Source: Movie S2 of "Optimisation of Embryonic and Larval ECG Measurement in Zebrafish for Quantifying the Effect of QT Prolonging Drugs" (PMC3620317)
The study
The authors set up an ECG method for zebrafish before the free-feeding stage, using a glass electrode on the skin over the heart, and ask whether it can be used to test the effects of drugs on the heart.

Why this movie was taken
It accompanies the ECG recordings with a direct view of a 3 days post fertilisation wild-type (AB*) larva before and after 30 minutes in 50 µM terfenadine, a histamine H1 receptor antagonist. It appears to be ordinary colour light microscopy of the live animal, with no fluorescent marker; dark spots and patches are natural pigment. There is one panel; the before and after parts appear to follow one another, and the framing differs between the first and last frames. The exact switch point, playback speed, frame interval and scale are not given, and no clock or scale bar is visible in the two frames seen. Anaesthesia and temperature during filming are not stated; ECG experiments were usually done at 21°C after brief MESAB anaesthesia.

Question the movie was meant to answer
Does the beating of the heart chambers (atrium and ventricle) differ before and after terfenadine, and if so, how?

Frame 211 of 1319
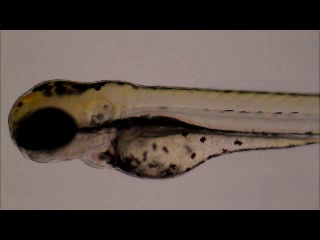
This larva's heart is a two-chambered pump tucked between the jaw and the front of the yolk, just under thin, transparent ventral skin. Pacemaker cells where the veins enter the atrium normally start each beat. The atrium contracts, the impulse slows in the atrioventricular canal so the ventricle can fill, and the ventricle then ejects blood through the bulbus arteriosus toward the gills and body, one ventricular beat per atrial beat.

Terfenadine is an antihistamine, but in other work it also blocks the ERG potassium channels that repolarise heart muscle. If it does so here, ventricular cells would stay refractory longer and might miss alternate atrial impulses, giving 2:1 block, as happened in explanted embryonic zebrafish hearts (PMC7844309). Oxygen reaches tissues largely by diffusion at this age, so a larva can survive a badly disturbed rhythm.

The animal is untreated: the title that has just faded reads "Control 3dpf prior to treatment". Its trunk is straight, the ear holds distinct otoliths, and the yolk is not yet used up. The pericardium bulges only modestly beneath the heart, without obvious oedema, and a faint reddish tint there probably comes from blood in the chambers, partly hidden by melanophores. One still cannot show rate, rhythm or which chamber is contracting.

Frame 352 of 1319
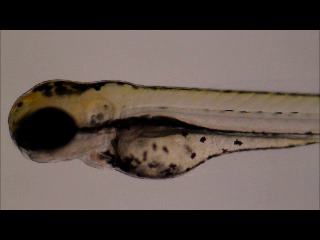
The untreated heart is pumping steadily, and blood passes between two chambers about eight times in this stretch. Each cycle lasts close to 16.5 frames. Haemoglobin tint deepens in a rounded patch near the ventral pericardial wall just as the tissue above and behind it, beside the melanophores at the front of the yolk, pales. About half a cycle later the two have exchanged. The rear area is probably the atrium, next to the veins that fill it, and the rounded patch the ventricle. Atrial contraction pushes red cells forward into the relaxed ventricle, which then ejects them while the atrium refills.

Opposite timing argues for two chambers contracting in turn, more than for one chamber rocking. Every atrial emptying is followed by one filling and emptying of the ventral chamber, so atrium and ventricle beat 1:1 here. Without a stated playback speed this cannot be given as beats per minute. Posture, yolk and pericardium are unchanged, with no sign of oedema.

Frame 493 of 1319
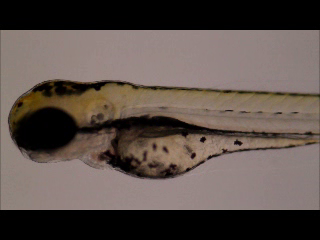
The untreated heart keeps the same even rhythm, with about eight and a half cycles of close to 16.6 frames in this interval and no pauses or dropped beats. Blood changes place as well as amount, as expected if two chambers fill in turn. When the area beside the yolk melanophores pales, the rounded ventral patch is full of haemoglobin-tinted blood, and half a cycle later the reverse holds. Blood is probably in the ventricle when the tint is ventral, and in the atrium when it lies nearer the yolk, where the veins deliver it.

The front edge of the yolk shifts slightly once per cycle, close to the time the rear area empties. This fits an atrium tethered to the yolk at its venous end and pulling on it as it contracts, which strengthens the chamber assignment. Each pull is matched by one ventricular filling, so every impulse is apparently crossing the atrioventricular canal. Pericardium and posture are unchanged.

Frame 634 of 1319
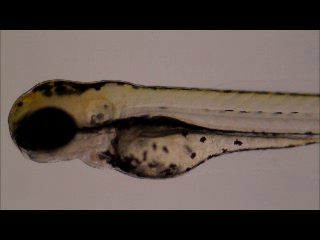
The heart is still passing blood between its two chambers, beat after beat, with about eight and a half even cycles of roughly 16.6 frames. The atrium beside the yolk melanophores pales as it contracts, and the rounded ventral patch, the ventricle, fills at the same time. The ventricle then pales as it ejects, while the atrium refills from the veins. It reaches its emptiest about 8 frames after the atrium does, roughly half a cycle, which leaves it time to fill.

Successive cycles differ by only a frame or so, with no alternation between long and short beats. An even atrial rhythm with one ventricular beat per atrial beat means that ventricular muscle has recovered each time before the next impulse arrives. That is the margin an ERG blocker would be expected to erode. The unchanged pose, yolk and pericardium fit one continuous untreated recording.

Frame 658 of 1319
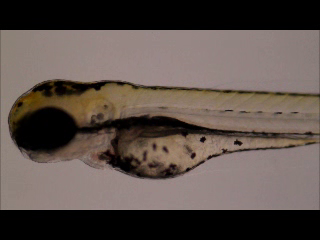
The ventricle ejects twice over this short stretch, so the larva's heart keeps its even rhythm. The haemoglobin tint starts as a rounded patch against the ventral pericardial wall, then shrinks back toward the pigmented front of the yolk. It spreads ventrally again about 16 frames after the start, and by the end the ventral area is pale and the tint lies back near the yolk. Red cells have probably been expelled into the bulbus arteriosus while venous blood collects in the atrium.

The cycle length matches the 16.6-frame rhythm kept since the recording began, and the rear area, probably the atrium, empties each time the ventral chamber fills. Melanophores cover part of the atrium, but enough of it shows above and in front of them to follow each contraction. The two chambers therefore beat one to one before the drug. Pericardium and posture are unchanged.

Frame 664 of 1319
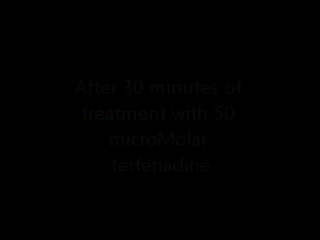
The larva's untreated record ends here with its heart still ejecting, and the title that follows, "After 30 minutes of treatment with 50 microMolar terfenadine", means the drug's half hour of action passes unfilmed. The baseline is firm: atrium and ventricle each completed about 27 even cycles of 16.6 frames, one ventricular beat following each atrial beat.

During the gap, terfenadine has presumably entered mainly through the thin skin, since the gills are still rudimentary at 3 days, and reached the heart muscle. If it blocks the ERG channels there, ventricular repolarisation should now be slower. No tissue is visible during the title, so nothing can yet be said about the response. A ventricle that fills and empties about half as often while the atrium keeps its pace would support 2:1 block; both chambers slowing together would point instead to the pacemaker, and the two effects could also combine.

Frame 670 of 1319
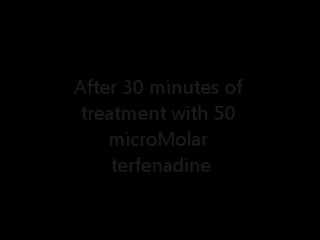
The larva is out of view throughout this interval, with only the title announcing 30 minutes in 50 µM terfenadine, so the heart's response cannot be judged yet. The few frames of title stand in for half an hour of drug exposure and cannot be counted as a pause in the heartbeat.

The baseline for comparison is a 16.6-frame cycle shared by atrium and ventricle, repeated about 27 times with little variation. A change in either chamber's cycle length, or in the ratio between them, should therefore stand out when the animal returns.

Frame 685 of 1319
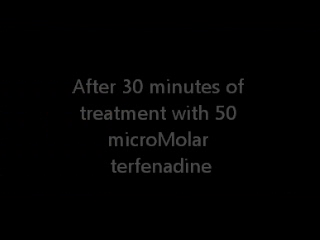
The larva is still out of view, with only the title for 30 minutes in 50 µM terfenadine showing, so its heart's response cannot yet be judged.

If the movie plays in real time at 25 to 30 frames per second, which is a guess, the untreated 16.6-frame cycle would be roughly 90 to 108 beats per minute, plausible for a larva this age kept near 21°C. The chambers' ratio does not depend on that guess. When the larva returns, the atrium and ventricle need to be followed separately over consecutive beats, since a slower ventricle alone would not distinguish conduction block from a slower pacemaker.

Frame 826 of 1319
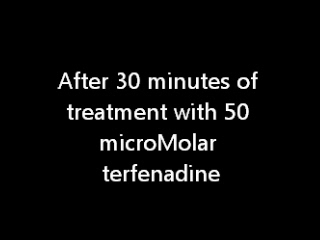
The larva stays out of view for this whole interval, with only the title for 30 minutes in 50 µM terfenadine showing, so its heart's response still cannot be judged.

The earlier notes leaned on ERG block alone, which is too narrow for a dose this high. In other work, micromolar terfenadine also blocks cardiac sodium and L-type calcium channels. Calcium current carries the impulse through the atrioventricular canal and triggers contraction, so losing it could also cause dropped ventricular beats, probably with weaker ejection. If the ventricle beats once for every two atrial beats when the larva returns, the movie would show the block but not which channel caused it. A prolonged QT interval in the ECG would point toward ERG, whereas a lengthened PR interval would suggest slowed conduction through the canal.

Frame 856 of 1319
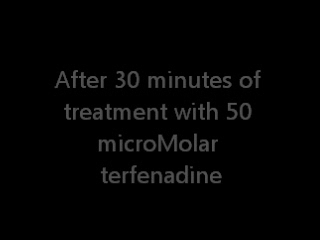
The larva is still unseen as the title for 30 minutes in 50 µM terfenadine fades out, so this interval adds nothing about how its heart responded. The treated recording probably follows shortly.

The before-and-after comparison has a limit. Pacemaker cells in a larva fire faster or slower with temperature, and anaesthetic can depress the heart, so half an hour of handling could shift the overall rate without any drug action. Such a shift would normally carry both chambers together. A change in the ratio of atrial to ventricular beats would be harder to explain that way and would be the stronger sign that terfenadine has disturbed conduction or ventricular recovery. Blood collecting in the atrium between ventricular beats would fit that reading, but the chambers' contractions would still need to be counted separately.

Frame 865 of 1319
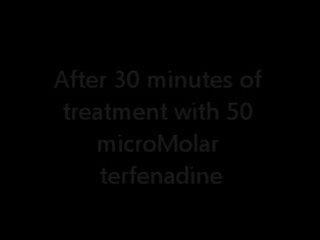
The larva is still out of view while the title for 30 minutes in 50 µM terfenadine fades almost to black, so these frames show nothing about how its heart responded.

The last note needs one qualification: blood collecting in the atrium would not by itself point to conduction block. A ventricle weakened by reduced calcium entry could also leave the atrium full, as could backflow through the atrioventricular canal, even with every atrial impulse conducted. The clearer evidence would be an atrium that contracts, relaxes and contracts again while the ventricle stays relaxed and full, repeated over several cycles.

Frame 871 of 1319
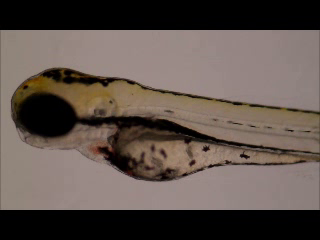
The larva is back in view after its half hour in terfenadine, and its heart is full of blood. Concentrated haemoglobin tint fills a broad area just in front of and above the melanophores at the front of the yolk, where both atrium and ventricle probably lie. The body is tilted compared with the untreated record, and the heart sits higher within its sac. The pale space beneath the tint is therefore pericardial cavity, and should not be read as an empty ventricle. A healthy heart is also full at some point in every beat, so one moment cannot show atrial pooling or a missed ventricular beat.

A small, strongly tinted spot lower on the front of the yolk was not evident before treatment. It is probably venous blood heading for the atrium, though whether it is flowing or stalled is unclear.

The trunk remains straight and the pericardium shows no obvious oedema. That does not argue against a drug effect, because conduction can fail within minutes while fluid usually takes hours to accumulate. Whether the heart is beating, and in what ratio, needs successive frames.

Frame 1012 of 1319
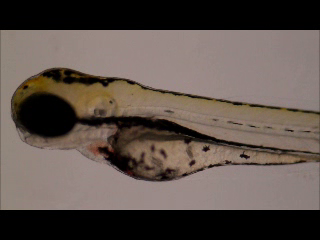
The atrium and ventricle have fallen out of step under terfenadine: the atrium contracts five times in this interval but the ventricle ejects only twice. Each atrial contraction is a brief, strong event. Haemoglobin tint vanishes from the area above and beside the melanophores for a few frames, near 877, 913, 934, 970 and 997, and the front edge of the yolk is tugged as it was before treatment. These beats average about 30 frames apart, against 16.6 untreated, so the pacemaker has slowed too.

After the beats at 913 and 970 the forward area, probably the ventricle, pales over the next 15 frames or so as it ejects. After those at 877, 934 and 997 it stays full. This is the pattern of 2:1 atrioventricular block, reported for terfenadine in zebrafish (PMC8533351). Overlap of the chambers makes their boundary uncertain.

Atrial intervals also alternate, longer (about 36 frames) after a blocked beat and shorter (21 to 27) when a ventricular beat falls between. The venous spot on the yolk persists, and the pericardium remains free of obvious oedema.

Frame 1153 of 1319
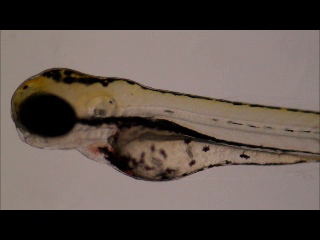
The 2:1 pattern holds as the treated heart goes on beating: the atrium contracts four times here and the ventricle ejects twice. The area above and beside the yolk melanophores loses its haemoglobin tint briefly near 1033, 1060, 1095 and 1120, which are probably atrial contractions. Only after the first and third does the forward ventricular area pale as it ejects. After the second and fourth it stays full or deepens, so those impulses apparently failed to excite the ventricle.

The atrial intervals again alternate, about 27 and 35 frames and then 25, the shorter ones containing the ventricular beat. Alternation like this is known from clinical 2:1 block, where each ventricular beat seems to hasten the next pacemaker discharge, though its cause here is a guess. Between ejections the ventricle waits about 60 frames, nearly four times its untreated cycle.

Blood does not form the rounded ventral patch seen before treatment, but the larva lies at a different tilt, so this cannot be read as weaker filling. The pericardium shows no obvious oedema.

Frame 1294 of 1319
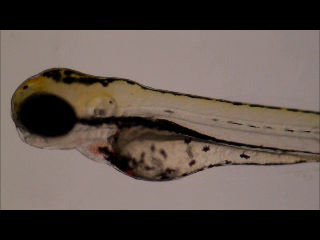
The treated heart keeps its alternating rhythm: five atrial contractions fall in this interval, near 1156, 1186, 1220, 1246 and 1281. The forward ventricular area pales after the first and third, and begins to pale again after the fifth. It stays full after the second and fourth, so every other atrial impulse still fails to bring a ventricular beat.

Red cells probably linger in the ventricle through each blocked beat, which gives the heart its heavily tinted look for most of the cycle. In terfenadine-treated larvae imaged elsewhere, ejection fraction was maintained and stroke volume rose while output fell (PMC8533351), so the retained blood need not mean weak contraction. Prolonged ventricular refractoriness from ERG block would explain failure of alternate impulses, and lost calcium or sodium current in the canal could do the same; the movie cannot separate them.

The venous spot on the yolk persists, and the pericardium shows no obvious oedema.

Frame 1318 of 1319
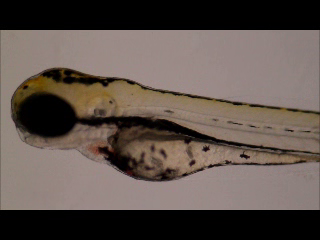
The treated heart finishes one ventricular ejection and makes one last atrial beat before the recording ends. The forward area, probably the ventricle, is palest near 1298 as it completes the ejection begun just before this stretch. Near 1306 the atrium contracts, and the tint above and beside the yolk melanophores fades briefly and returns. The ventricular area then deepens and stays full for the 12 frames left, as after earlier blocked beats, though the record stops too soon to be certain.

Over a similar 24 frames before treatment both chambers completed about one and a half cycles together. Across the whole treated record the atrium averages about 31 frames per beat and the ventricle about 61, against 16.6 for both before. Terfenadine has thus probably slowed the pacemaker to a little over half its rate and let only alternate impulses through, leaving the ventricle at about a quarter of its former rate, assuming equal playback speed. Posture is unchanged, without obvious oedema.

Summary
The larval heart fills its atrium from veins over the yolk, delays the impulse in the atrioventricular canal, then ejects blood from the ventricle. Haemoglobin makes this visible through the thin skin, although melanophores hide part of the atrium. A title before frame 211 marks the first recording (211–660) as the control. In it, blood passed between the atrium beside the yolk melanophores and a rounded ventral ventricle in opposite phase, through about 27 even cycles of 16.6 frames, one ventricular beat per atrial beat. A title (661–868) stands in for 30 unfilmed minutes in terfenadine. From frame 871 the atrium contracted 15 times, about 31 frames apart, in alternating long (35) and short (26) intervals. The ventricular area ejected after every second atrial beat only, about every 61 frames, and stayed full after the others. The trunk stayed straight, without obvious pericardial oedema. Playback speed is unknown; at 30 frames per second the rates would be about 108 per minute for both chambers before, and about 59 (atrium) and 29 (ventricle) after.

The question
Yes, the beating differs. Before terfenadine atrium and ventricle beat 1:1; afterwards the atrium slowed to a little over half its rate and the ventricle to about a quarter, because only alternate atrial beats were followed by ejection. This is 2:1 atrioventricular block on top of a slower pacemaker. All seven conducted beats and all eight blocked beats fit the pattern. The weak point is telling the chambers apart, since they overlap and the larva was tilted between recordings. The assignment rests on opposite timing in the control, the tug on the yolk edge with each atrial beat in both records, and a matching pattern in the companion haloperidol recording, described by its authors as atrioventricular block (the pimozide one is similar but fainter). Bradycardia and 2:1 block are reported for terfenadine and other ERG blockers in zebrafish larvae (PMC7844309, PMC8533351). The movie does not show which channel is blocked, and equal playback speed before and after is assumed for the rates, not for the ratio.

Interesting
First, atrial intervals alternate, shorter when they contain a ventricular beat. The pimozide recording alternates similarly. This resembles the ventriculophasic rhythm of clinical 2:1 block, perhaps through stretch or venous filling acting on the pacemaker. Confidence is high for the alternation, low for the cause. Simultaneous voltage imaging of sinus node and ventricle, with contraction uncoupled, would test it.

Second, the ventricle is emptiest about 15 frames after the atrium when a beat conducts, against about 8 before treatment. Conduction through the canal may be slower, or ventricular contraction slower or longer. Confidence is moderate for the longer lag, low for the reason; the PR and QT intervals of the ECG would separate these.

Third, a blood-tinted spot at the lower front of the yolk is conspicuous after treatment (871–1318) but not before, and the heart itself looks more heavily tinted. Venous blood is probably backing up behind a heart that ejects less often; venous blood over the yolk also increased in the companion recordings, most after blebbistatin stopped visible beating. Confidence is moderate, because tilt could contribute; track labelled red cells in one fixed larva, with vehicle controls.

